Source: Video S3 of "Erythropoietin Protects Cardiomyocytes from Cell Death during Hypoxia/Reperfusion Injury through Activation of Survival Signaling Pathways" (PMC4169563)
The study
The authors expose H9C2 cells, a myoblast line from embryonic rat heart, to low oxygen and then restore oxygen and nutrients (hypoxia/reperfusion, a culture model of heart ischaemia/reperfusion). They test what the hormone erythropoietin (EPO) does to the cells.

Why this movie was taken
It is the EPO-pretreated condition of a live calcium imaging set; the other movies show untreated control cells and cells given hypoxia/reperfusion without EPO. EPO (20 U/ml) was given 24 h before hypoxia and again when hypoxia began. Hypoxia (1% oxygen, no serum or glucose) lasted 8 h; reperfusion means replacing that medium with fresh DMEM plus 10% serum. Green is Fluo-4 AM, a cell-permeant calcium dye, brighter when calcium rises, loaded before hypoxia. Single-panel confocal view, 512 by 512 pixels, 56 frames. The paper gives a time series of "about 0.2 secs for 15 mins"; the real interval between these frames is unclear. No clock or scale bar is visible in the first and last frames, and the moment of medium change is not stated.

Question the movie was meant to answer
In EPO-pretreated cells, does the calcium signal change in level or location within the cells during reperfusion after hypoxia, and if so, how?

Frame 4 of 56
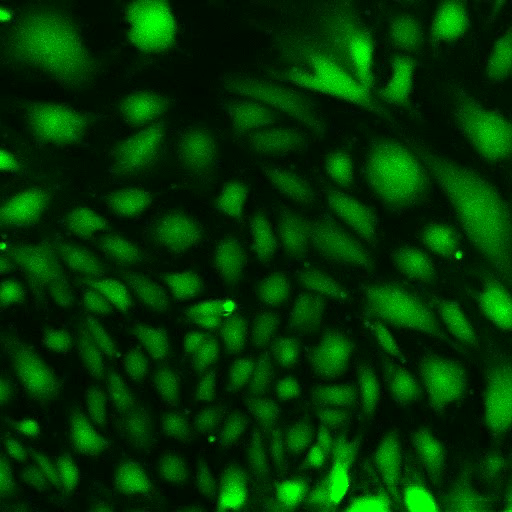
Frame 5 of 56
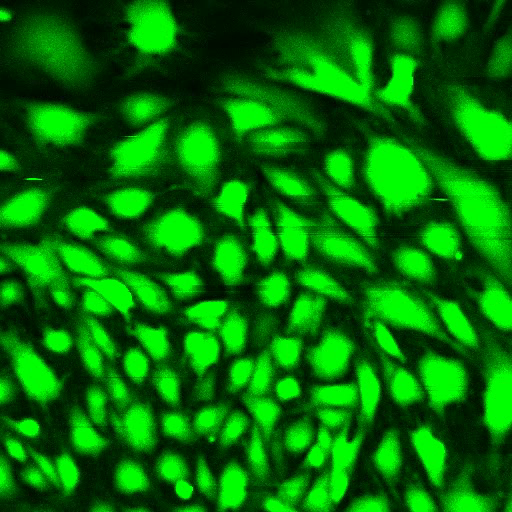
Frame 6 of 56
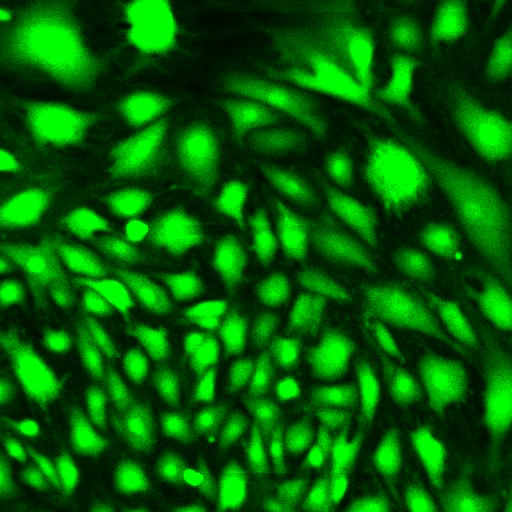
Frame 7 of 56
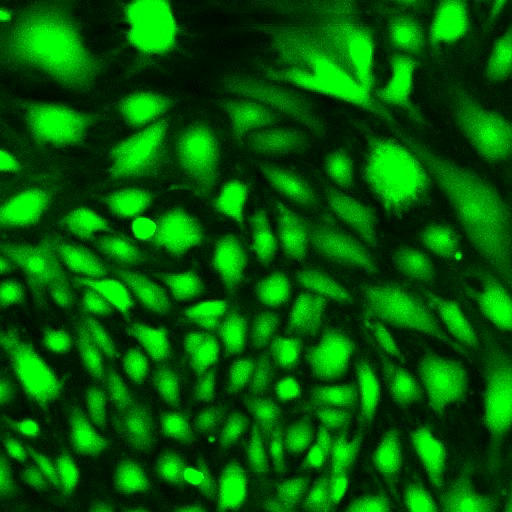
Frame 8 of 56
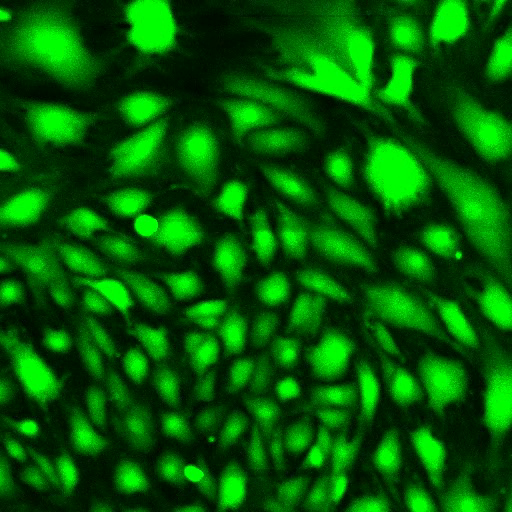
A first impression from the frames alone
The protected cells show the large calcium surge. Seen here: nearly all cells surge at frames 4-5 and partly clear from frame 6. The earlier comparison found no comparable surge in the control or untreated hypoxia/reperfusion movies. Established: reperfusion calcium overload is usually treated as harmful, so a protected condition might be expected to show less calcium. Inference: the surge may mark cells that kept filled stores, receptors and ATP-driven clearance, so EPO may preserve responsiveness instead of suppressing calcium. EPO signalling through phospholipase C could also prime the response. Alternatively, only this movie may include the moment of medium change.

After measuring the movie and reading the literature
Calcium surge coincides with fluid movement
In the one hormone-treated dish filmed, 101 of 103 measured cells brightened just as drifting debris showed fluid moving through the field, so the surge is most simply a reaction of living cells to fresh medium, and neither of the other two dishes can show that the hormone caused it.

What cannot be tested comes first. There is one EPO dish, no control given fresh medium, no EPO-without-hypoxia movie and no marked medium change. Whether EPO causes the surge, and how, is therefore untested.

The surge itself is real. Of 103 segmented cells, 101 exceed 1.25 times baseline in frames 4-8 and 89 more than double; none does so in frames 1-3, and two never respond. The median peaks at 2.53 in frame 5, falls to 1.70 by frame 10 and ends at 1.55. Clearing is incomplete: 88 of 103 are still above 1.25 at the end. Saturation makes the peak a lower limit. Drift is negligible. A gain change is unlikely, because noise at matched brightness in frames 6-8 is close to frame 4 although signal has doubled; frame 5 alone is about 30% noisier and frame 3 quieter, so compression limits this test.

Fluid was moving. All three debris streaks in 56 frames lie in frame 5, and floating bodies arrive at frames 5-6. I infer that this is the replacement of hypoxic medium by DMEM with serum, although the first cells brighten late in frame 4, just before the first streak. Serum evokes calcium rises in other cells, and medium changes release ATP that acts on purinergic receptors. A generic response is enough.

The comparison that made the finding special fails. The control movie shows no disturbance; one of 29 objects ramps slowly. The untreated hypoxia/reperfusion movie has an abrupt event at frames 9-11: 51 of 51 nuclear regions dim, cells bleb across the field, and 48 of 51 fall below half by frame 24. I take this as its exchange, but no debris streak confirms it. Against a simple 'no response without EPO', 15 of 51 perinuclear regions there exceed 1.25, mostly at frames 12-14; blebs or a masked calcium rise could do this. The contrast fits better-preserved EPO cells, but does not show it.

The paper reports part. Figure 6 shows and plots a higher signal after reperfusion with EPO; the early peak and clearance are absent from the text. Figure 5 has no calcium time course. The untreated end panel resembles frames after gain changes, so its brightness is not comparable.

Verdict: observation confirmed in one dish; interpretation not supported. It is a new case of a known response to fresh medium. The idea that a surge marks preserved cells keeps about 10%. The decisive test is an identical, marked medium change in all groups at fixed settings.

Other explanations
(a) EPO specifically preserves or primes calcium responsiveness: about 12%. For: only the EPO dish shows the field-wide surge. Against: one dish, no challenged control; in S2 51 of 51 nuclear regions dim below 0.8x at frames 9-10 and 48 of 51 fall below 0.5x by frame 24, so a surge could be hidden. Indeed 15 of 51 perinuclear rings exceed 1.25x and 4 exceed 1.5x in frames 9-20, mostly at frames 21 minus 9 to 7 (frames 12-14); this may be blebs filling the ring or a masked calcium rise, and it weakens 'no response without EPO'. (b) Harmful reperfusion overload in EPO cells: about 6%. For: 88 of 103 still above 1.25x at the end. Against: 55% median clearance by frame 10, cells keep shape and dye. (c) Focus change on fluid addition: about 4%. For: S2 dims abruptly at frames 9-10. Against: in S3 cells on the same rows differ (0.92 to 2.56x in frame 4). (d) Extracellular or serum fluorescence: about 2%; dark areas rise only 14 to 21 grey levels. (e) Detector gain: about 1%; frames 6-8 noise argues against it, frame 5 alone is less clean. First reader's alternative, that only this movie includes the medium change, is undecided: S1 shows none; S2 has an abrupt event that is probably its exchange, but no debris streak proves it.

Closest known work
Nearest opened: PMC4653679 (passages): serum readministration gives an initial cytosolic calcium rise, with later spikes of about 2.5-2.7-fold GCaMP3, in mesothelial cells; same stimulus class, different cell, no hypoxia or EPO. PMC5610203 (passages): medium changes and rinsing release ATP, and mechanically induced Ca2+ waves are attributed to P2 receptors; cardiomyocytes listed, H9C2 reperfusion not shown. PMC4169563 (source, opened): reports the net rise, not the transient. PMC5700273 (passages) and PMC4227220 (passages): H9C2 calcium dye rises after hypoxia/reoxygenation, endpoint measurements, and less calcium goes with protection. PMC7290748 (passages): preconditioning slows calcium rise during hypoxia in adult cardiomyocytes. Left as new: only that such a surge is visible in EPO-pretreated H9C2 cells after hypoxia, in one dish. Ten searches found no such movie; older EPO-calcium papers outside the open collection were not reachable.

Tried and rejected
Gain change: rejected on frames 6-8, with the caveat that frame 5 is about 30% noisier and frame 3 half as noisy as neighbours. Lateral drift: rejected. Saturation as the source: it truncates the peak. Calcium wave from bottom to top: not claimed, since raster scanning with onset late in frame 4 gives the same order. Debris streaks as proof of exchange in S2: came out negative at threshold 40, and later hits at lower thresholds are noise after the gain change. Hidden surge in S2: nuclear regions 2 of 51 above 1.25x before frame 41 (1.31x at f6, 1.28x at f30), but perinuclear rings 15 of 51 above 1.25x, unresolved. S1 outlier: one object ramps slowly to 1.83x, unlike a surge. Frame interval not recoverable, so no times in seconds.

